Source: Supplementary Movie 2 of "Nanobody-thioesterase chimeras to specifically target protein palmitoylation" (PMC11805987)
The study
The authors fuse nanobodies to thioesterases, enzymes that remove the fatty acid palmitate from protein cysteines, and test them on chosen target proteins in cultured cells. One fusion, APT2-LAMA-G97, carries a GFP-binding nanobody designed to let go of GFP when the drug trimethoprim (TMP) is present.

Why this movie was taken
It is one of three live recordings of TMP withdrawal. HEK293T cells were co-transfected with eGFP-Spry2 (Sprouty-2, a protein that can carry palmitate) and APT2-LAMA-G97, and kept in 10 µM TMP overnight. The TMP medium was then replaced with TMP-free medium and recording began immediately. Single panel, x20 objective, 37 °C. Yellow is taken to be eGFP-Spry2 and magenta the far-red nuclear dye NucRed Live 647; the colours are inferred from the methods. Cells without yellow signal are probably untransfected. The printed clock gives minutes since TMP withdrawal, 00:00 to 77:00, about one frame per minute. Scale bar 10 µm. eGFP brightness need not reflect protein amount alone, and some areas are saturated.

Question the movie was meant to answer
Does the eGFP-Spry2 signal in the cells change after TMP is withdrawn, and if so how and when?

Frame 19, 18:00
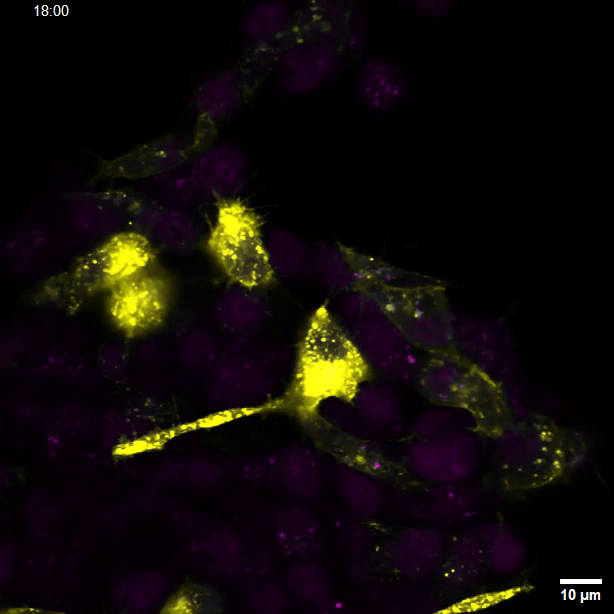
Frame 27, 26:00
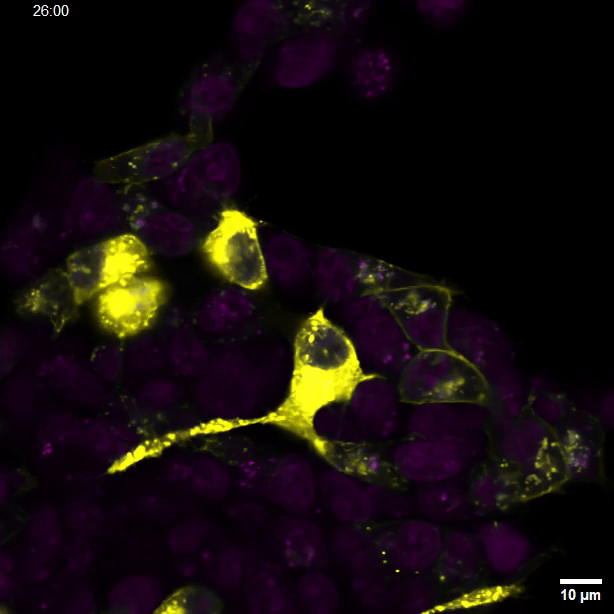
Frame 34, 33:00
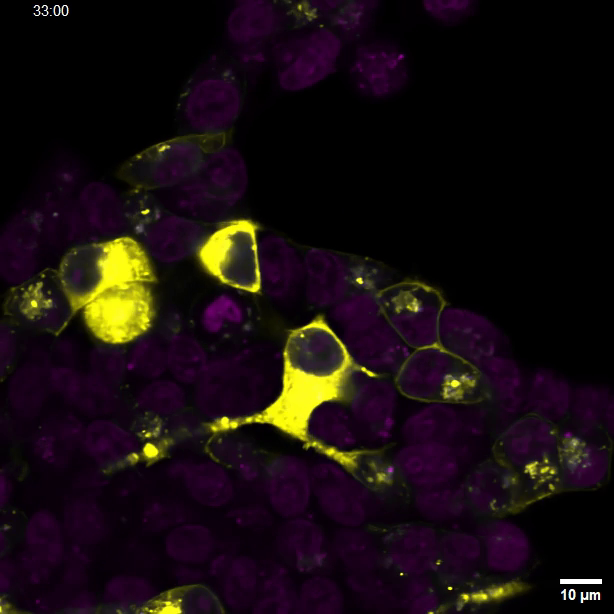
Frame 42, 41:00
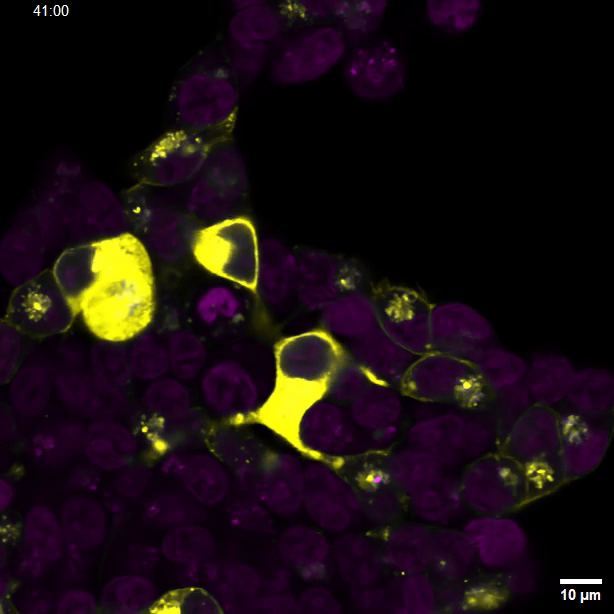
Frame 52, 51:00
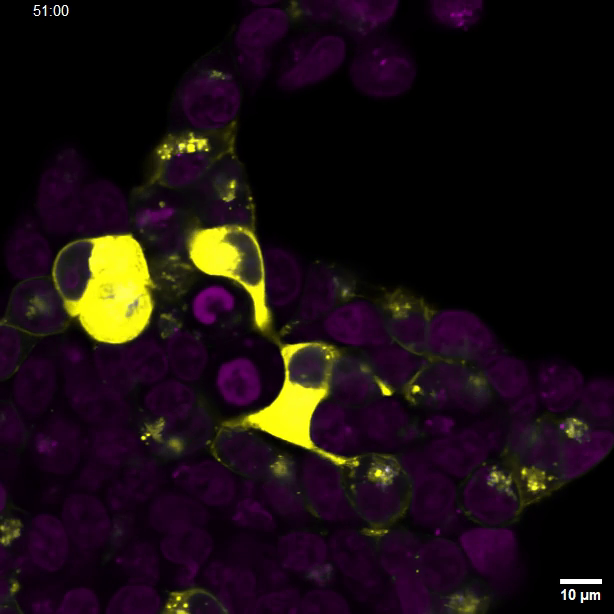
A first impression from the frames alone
Scattered eGFP-Spry2 puncta gather into one perinuclear rosette per cell while the plasma-membrane rim stays. Seen: between about 22:00 and 41:00, puncta spread through these cells become one compact cluster beside each nucleus. Rims and nuclei are sharp at 00:00 and again at 33:00-41:00, yet the clusters are clearly larger at the later times. My earlier estimate for the two touching cells was about a twofold rise in bright-vesicle signal with little rim change. Cluster shape varies: round rosettes in most cells, and a bar-like cap in one narrow-arm cell (frames 45-56). Established: depalmitoylated peripheral proteins can be trapped again on Golgi membranes, and recycling endosomes and late endosomes or lysosomes also gather near the centrosome. Inference: rim-to-Golgi delivery after APT2 recapture would fit, as would dynein-driven clustering caused by medium change, dye or light. The background mentions neither this gathering nor a rim that does not dim.

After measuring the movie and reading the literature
Puncta "gathering" mostly follows a moving focal plane
In moderately bright cells, spots of labelled Sprouty-2 seem to collect beside the nucleus after drug withdrawal, but the focus shifts and returns over the same minutes, and in all four cells that could be measured a group of spots was already beside the nucleus at the start, so the change cannot be credited to the drug or the enzyme.

The tests that would settle this, full-volume stacks and a continued-TMP or dead-APT2 movie, do not exist here. What follows is the best reading without them.

Moderately expressing cells do change as described: scattered eGFP-Spry2 dots early, one compact cluster beside the nucleus later.

The optical section also changes. Nuclear dye signal falls to nearly half by 13:00 and regains its starting level at 36:00. Filopodia and fine surface puncta during the dip suggest a section near the cell base. The reported gathering, 22:00-41:00, is the recovery, so only frames near 00:00 and after about 30:00 can be compared, and then only approximately.

In that comparison, 4 of 4 measured cells already have a juxtanuclear group at 00:00. None shows lasting strong tightening by frame 44: the lower touching cell goes from 10.9 to 11.0-12.1 px, the upper from 13.9 to 10.9-13.0 px, arm cell 1 from 12.8 to 10.5-13.0 px, and the cell below the bright one reaches 9.5 px only at frame 48. The measuring circle cuts off distant dots, which favours this result. In a second arm cell, and in one cell of movie 1, blurred haze comes before sharp spots, as when a structure above the section comes into focus. In the main movie, dye spots in unlabelled cells also go from scattered to clumped.

Several results go the other way. Spot signal about doubles in 2 of 4 cells, and in the upper touching cell the rim stays flat (42 to 30-43), as the reader said; in the lower cell it rises to 54-57. The right-edge cells look scattered at 00:00, and I could not isolate them for measurement. One movie-3 cell tightens from 19.5 to 10.5 px with its nucleus visible, though that section also climbs. The dye-spot control shows no clear trend in movies 1 and 3.

The paper reports punctate eGFP-Spry2 becoming diffuse in 15-45 min. Fig. 4B shows compact clusters without nanobody and with TMP, so the clusters themselves do not require withdrawal. N-Ras moves inward on depalmitoylation by ABHD17A, but APT2 had little effect; sprouty-2 is already cited on endosomes.

I conclude that a changing section is the likeliest main cause (about 60%), with real but non-specific vesicle gathering second (about 30%). Rim-to-Golgi delivery is unsupported: neither of two measured rims shows sustained loss. Cause and mechanism are untested. The useful residue is a caution: the focus change overlaps the window in which the paper reads redistribution.

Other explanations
1. Real but non-specific inward gathering of endosomes/lysosomes with rounding, medium change, temperature or light (about 30%). For: movie-3 cell, twofold spot rise in 2 of 4 cells, right-edge cells by eye, magenta spots in untransfected cells of the main movie. Against: confounded with focus everywhere; clusters already present at 00:00 in 4 of 4.
2. APT2-driven depalmitoylation and Golgi recapture (about 7%). For: timing; N-Ras precedent with another enzyme; upper cell gains cluster signal. Against: no sustained rim loss where measured (0 of 2: one up, one flat, dipping to 30 at frame 40); untransfected cells' dye spots change too; paper finds depalmitoylated Spry2 cytosolic. The decisive controls are missing, so it is unsupported and not disproved.
3. Nanobody-induced eGFP brightening: a plausible contributor to brighter clusters (authors state the effect), but it cannot move or tighten puncta, and a flat rim in the upper cell does not favour it. Whether these dim cells carry the fusion is unknown (about 3% as the main cause).
4. Bleaching, saturation or display: not supported; clipped fraction in clusters is at most about 3%.

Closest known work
Nearest: PMC11805987 (source, opened): same cells; punctate-to-cytosolic, with compact clusters in Fig. 4B; gathering not described.
PMC7657471 (Locatelli 2020, passages opened): sprouty-2 S-acylated by Golgi zDHHC enzymes; cites early, late and recycling endosomes; S-acylation-deficient mutants lose plasma membrane in PC12. Same protein; no acute depalmitoylation or live gathering.
PMC4755737 (passages opened): ABHD17A overexpression moves N-Ras from plasma membrane to internal membranes; APT1/APT2 had little effect. Another enzyme and cargo, and the membrane pool falls.
PMC4239634 (passages opened): APT1/APT2 do not release NMNAT2 from membranes; precedent for retained label only.
PMC9800311, PMC4930482: seen in search only, not opened.
Left as new: only an untested possibility that weak expressers keep and gather vesicular Spry2.

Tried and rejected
Patch correlation of nuclei with frame 1 to find a matching plane: decays steadily with cell movement, no plane picked. Fixed-box Rg in the left cell and right-edge group: neighbours enter, no fall, not interpretable. Movie 3 lower-left cell: Rg about 28-31 -> 23-27 -> 31-35 px, contaminated by the bright neighbour. The Rg measure detects visible tightening in movie 3's dim cell, but there in a fixed box, not the 22-24 px circle used in the main movie, so it is an imperfect positive control. Magenta inside rosettes was not used to name lysosomes because of possible compression colour bleed. My first statement that rim and cluster rise together is withdrawn as general: it holds in 1 of 2 cells.

